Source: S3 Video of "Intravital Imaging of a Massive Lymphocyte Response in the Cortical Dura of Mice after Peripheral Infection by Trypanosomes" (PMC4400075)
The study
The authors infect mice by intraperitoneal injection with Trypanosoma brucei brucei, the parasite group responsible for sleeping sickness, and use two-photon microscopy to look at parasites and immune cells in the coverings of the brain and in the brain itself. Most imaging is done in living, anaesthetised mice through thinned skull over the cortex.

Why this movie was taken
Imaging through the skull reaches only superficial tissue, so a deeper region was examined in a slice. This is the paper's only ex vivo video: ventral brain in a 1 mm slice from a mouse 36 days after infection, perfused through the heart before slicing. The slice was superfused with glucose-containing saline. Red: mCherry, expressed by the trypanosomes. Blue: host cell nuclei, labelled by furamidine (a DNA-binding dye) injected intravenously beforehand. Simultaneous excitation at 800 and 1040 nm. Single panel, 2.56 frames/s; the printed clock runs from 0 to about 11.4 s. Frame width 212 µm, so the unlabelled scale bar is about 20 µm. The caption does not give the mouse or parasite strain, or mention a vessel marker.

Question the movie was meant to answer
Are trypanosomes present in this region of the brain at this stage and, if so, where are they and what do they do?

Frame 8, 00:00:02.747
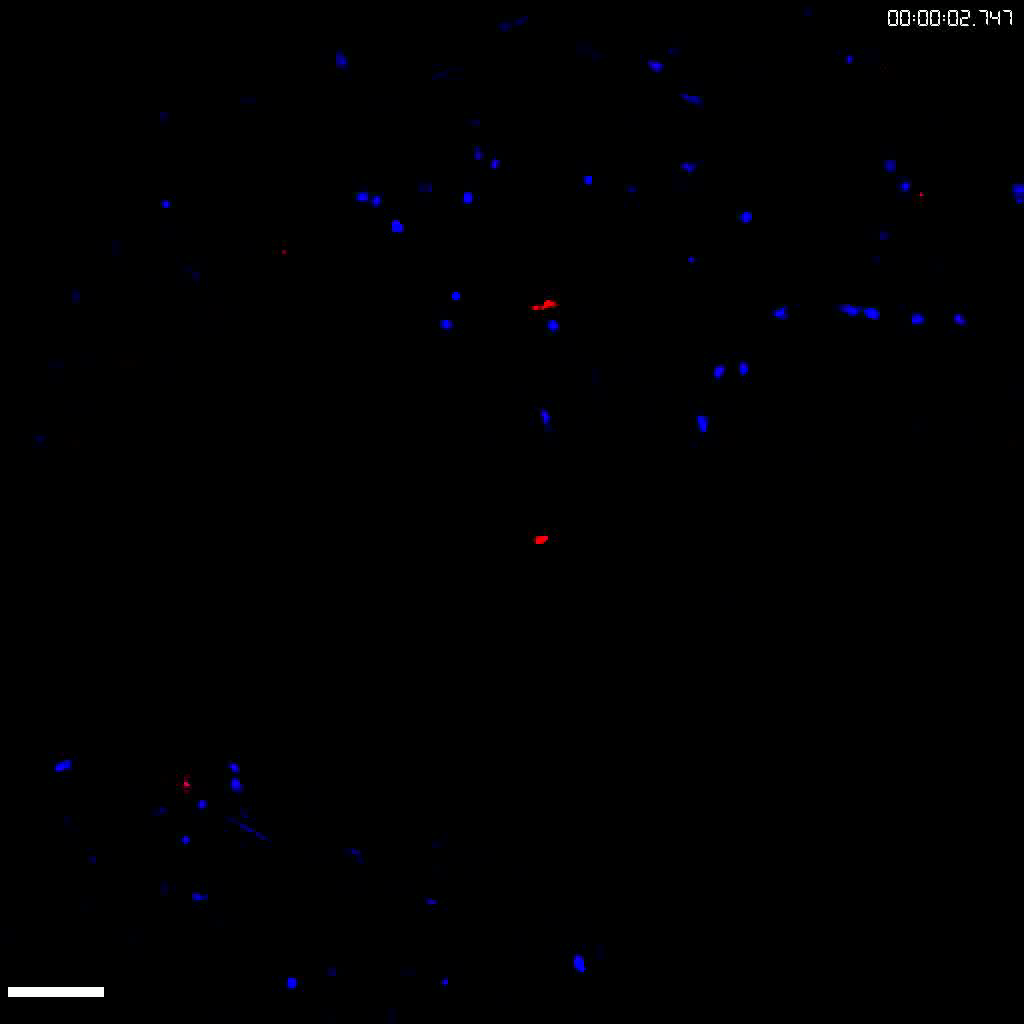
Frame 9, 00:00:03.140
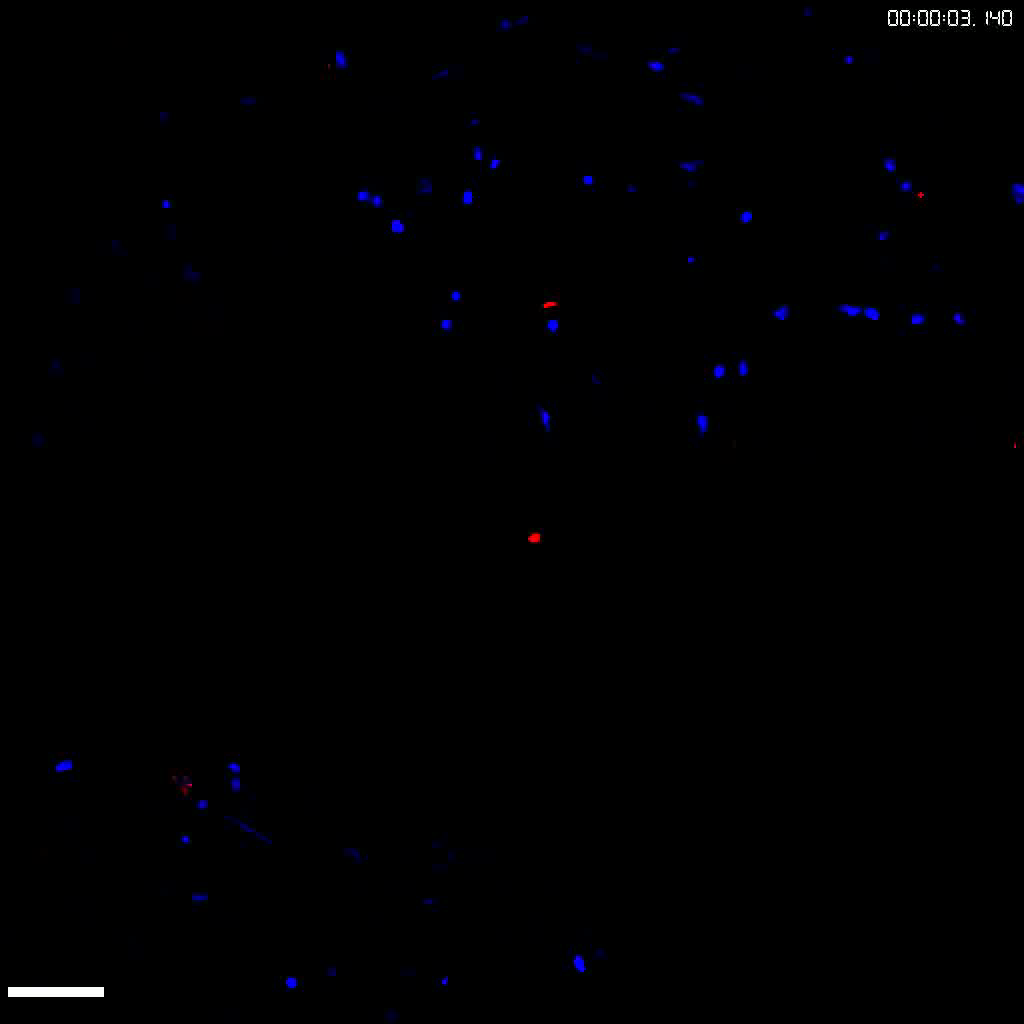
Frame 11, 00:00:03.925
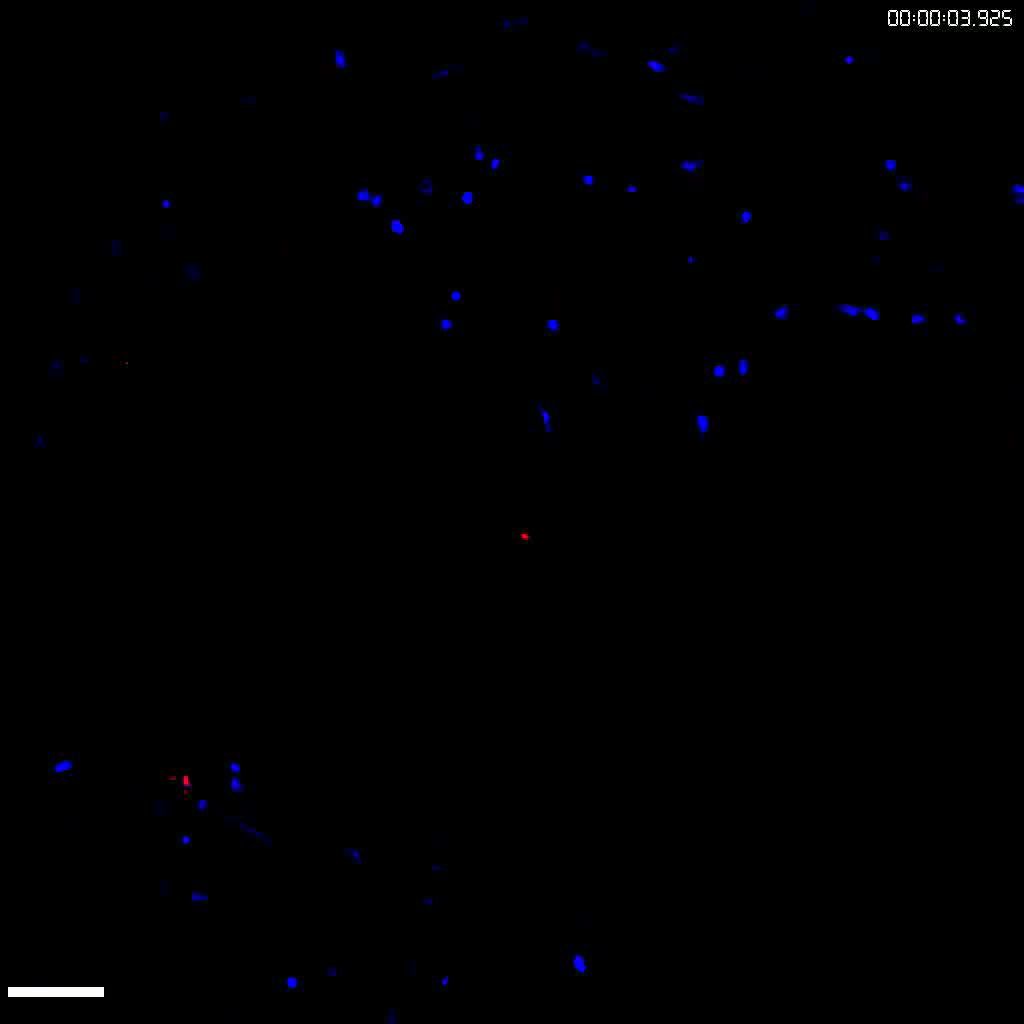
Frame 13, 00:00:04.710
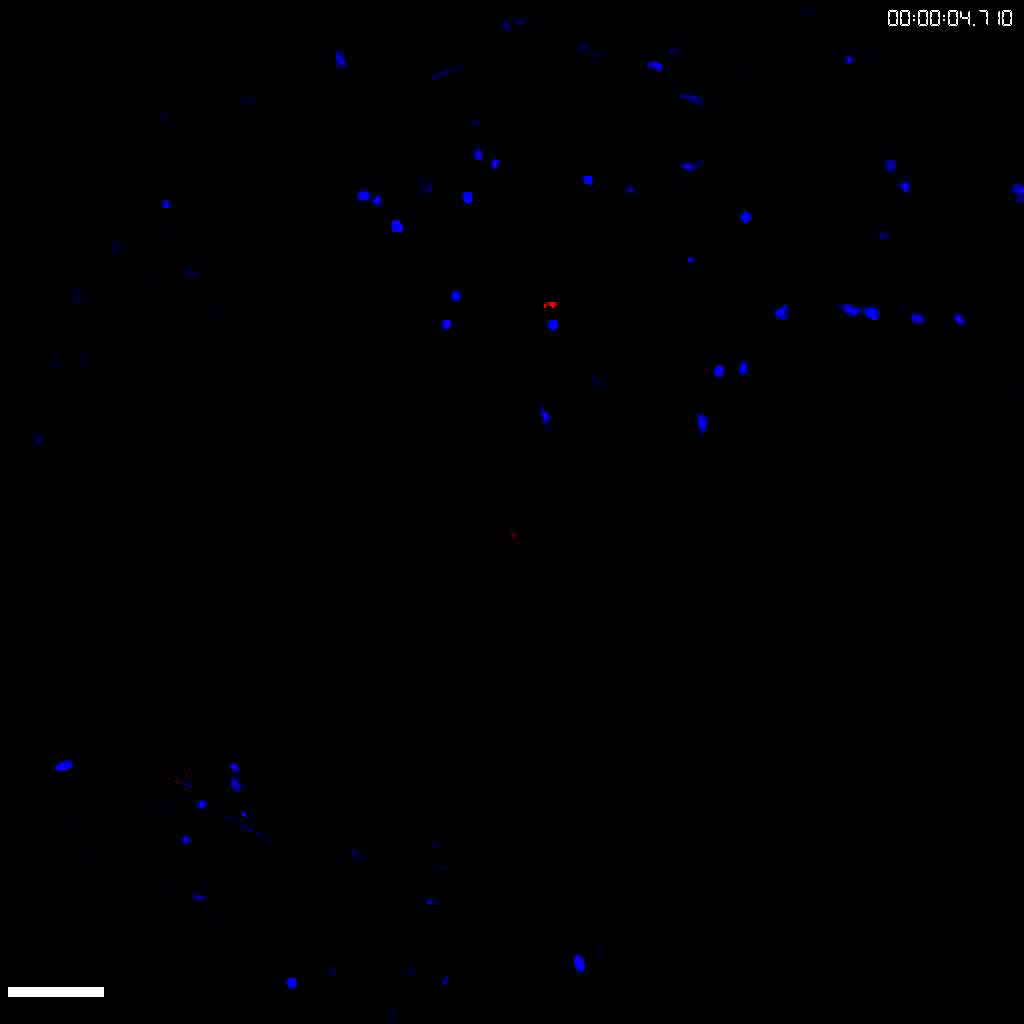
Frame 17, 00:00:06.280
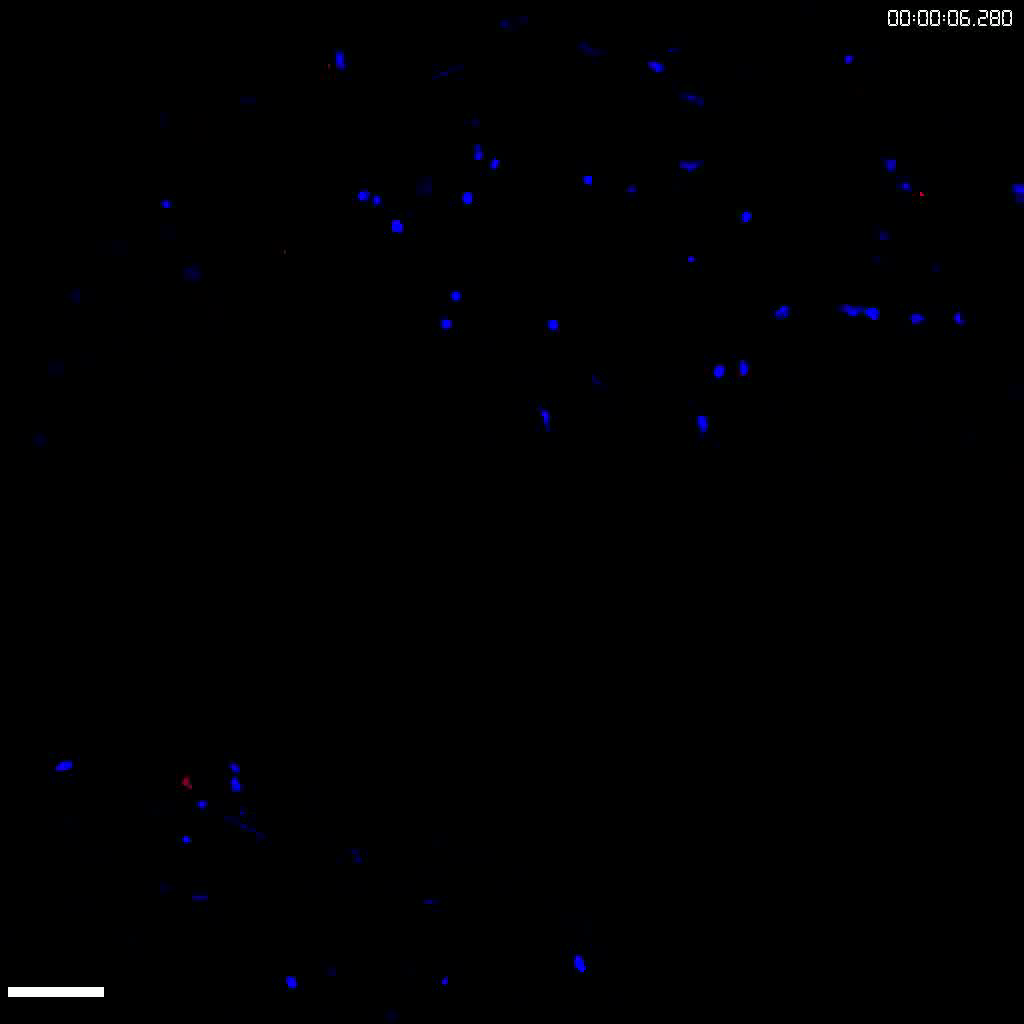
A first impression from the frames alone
The second trypanosome in the nucleus-free zone appears where a straight extension of the first one's return course would take it. The notes leave the two bodies unlinked. Read by eye from the close-up sheets, the first parasite's return from 2.75 to 4.71 s runs nearly straight along one axis for about 5-6 µm on the stated scale. The faint speck at 7.46 s and the rod at 7.85 s lie a further 5-6 µm along almost the same line. That distance needs only a similar or slightly slower speed (about 2 µm/s, against nearly 3 µm/s before) during the roughly 2.7 s out of plane. One cell that kept travelling just above or below the plane is therefore simpler than two cells. It would make the 'loop' an outward leg, a turn and a longer return leg that passes the starting point. All its positions fall in a strip about 12 µm long and 5 µm wide, which could mean a narrow path such as a perivascular cleft. That last step is inference, because no wall is labelled.

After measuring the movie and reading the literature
Probably one parasite leaving and re-entering view
In a brain slice a bright trypanosome vanished and about three seconds later one appeared under five micrometres away; this one event is probably one cell wandering locally, but the film cannot prove identity and does not show a straight course or a narrow channel.

First, what cannot be tested: nobody can follow this parasite through its disappearance. There is one event, one plane, no depth data and no vessel label. Everything about identity and route is inference.

A bright trypanosome in the zone without labelled nuclei runs out, turns, comes back and fades at 4.71 s. A second bright body appears at 7.85 s. The reader's geometry holds loosely: the return leg is nearly straight (5.65 um net for 5.90 um path), the new body is 4.7 um further on, within 13 degrees, without drift, and the two are never seen together (0 of 30 frames).

One cell is the likelier reading, about 70%. The gap needs only 1.5 um/s; a uniformly scattered stranger would land so close about 0.5% of the time; and in S4, 78-84% of displacements over 3.2 s are this small (27-35 tracks). The paper describes trypanosomes in dura moving up and down through the plane, confined within 30 um, covering 10.8 um in 12 s at 36-39 days. The joined track here spans 11.6 um. Against: in crowded S4 re-entry near an exit is hardly above chance (55 vs 50%; 45 vs 36%), and body size does not separate one cell from two.

Travel straight on is not established. Extrapolation overshoots by 3.7 um, positions miss the line by 0.8-0.9 um on opposite sides, and after re-entry the body moves across it. In S4 none of 27 (or 40) directed legs continued within 15 degrees 3.2 s later (7 or 12 tracks), though that tracking loses fast leavers. One result goes the other way: in S6 a trypanosome ran straight for 26 um in about 2 s before stopping and partly returning, and the paper notes occasional longer excursions (Fig 10B,C). So straight runs happen; this event does not show one. The 13-degree match would arise by chance about one time in fourteen and was noticed afterwards.

A perivascular cleft is untested. The nearest labelled nucleus is 23-25 um away, and intravenous furamidine labels dural, endothelial and some blood cell nuclei, so the dark zone need not be empty. Elongated localities already appear in dura.

The nearest known result is the source paper's own account of confined, plane-crossing movement in dura. Running, tumbling and reversing are described elsewhere, as are motile trypanosomes in mouse cortex. What remains is one probable example in a ventral slice, of low interest.

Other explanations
(a) One cell going straight just out of plane, the reader's reading: about 15%. For: 13 degrees from the leg, about 7% by chance under random direction and chosen after the fact; the speck fits about 2 um/s; and in S6 one cell ran straight for about 2 s, from y=47.8 to 22.0 um in frames 18-26, 26 um at about 13 um/s, then stopped and came back 4-8 um, so sustained straight runs do occur in this host. Against: 3.7 um short of constant velocity, off-line on both sides, turns across it; in S4 0/27 or 0/40 legs continued within 15 degrees and 74-78% pointed backward, error 2.5-3.4 um for staying vs 7.8-8.8 for straight (7 or 12 tracks; the linker drops fast leavers, so this is biased against straight runs).
(b) Two trypanosomes using one patch: about 30%. For: no identity mark, overlapping sizes, near-chance S4 re-entry, and the paper's Fig 10B shows dense overlapping localities in dura. Against: close re-entry in a sparse zone.
(c) Perivascular cleft or channel (compatible with a or b): untested, no vessel or wall label. Nearest labelled nucleus about 23-25 um. Fig 10B,C shows some elongated restricted localities in dura at 13 dpi, so an elongated patch is not unusual and does not identify a structure.
(d) Codec or display artefact: rejected for the bodies; possible for the frame-20 speck.

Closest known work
Nearest: PMC4400075 (source, opened, passages read): confined wandering with plane crossing, in living dura; what is left as new is only a plausible track of this kind for one event in a ventral brain slice. PMC3358310 (opened, passages): T. brucei run-and-tumble in vitro, tumbling speeds 2.7-3.8 um/s, like those here; 3D, in medium. PMC6759355 (opened, passages): T. carassii in zebrafish alternates directional and non-directional swimming, swims backward, whip-like turns; other species and host. PMC3432051 (opened, passages): motile extravascular T. b. brucei in mouse cortex, mostly near postcapillary venules, some perivascular; vessels labelled, early days. PMC3950183 (opened, passages): T. brucei between pia cell layers and in Virchow-Robin space by electron microscopy; fixed. PMC10745224, PMC7987620: search result only.

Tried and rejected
Constant-velocity prediction fails in time and distance. Nearest nucleus from maximum projection gave 0.3 um because the saturated red body bleeds into blue; median projection used instead. First S4 leg filter (straightness >0.8) found no legs and crashed; relaxed to 0.6, a choice made after seeing that. S9 about 7 s between frames, so its call-30 output, run with a wrong interval, is discarded. S7 tracks contaminated by vessel bleed, discarded. S6 automatic legs (10 overlapping legs from 2 tracks, angles 9-60 degrees in five, 164-179 in five) were checked by eye and by centroid list: the run is real, the legs are not independent. S5 opened: furamidine dots, dense and several per cell, not linked. Size as an identity marker: uninformative.

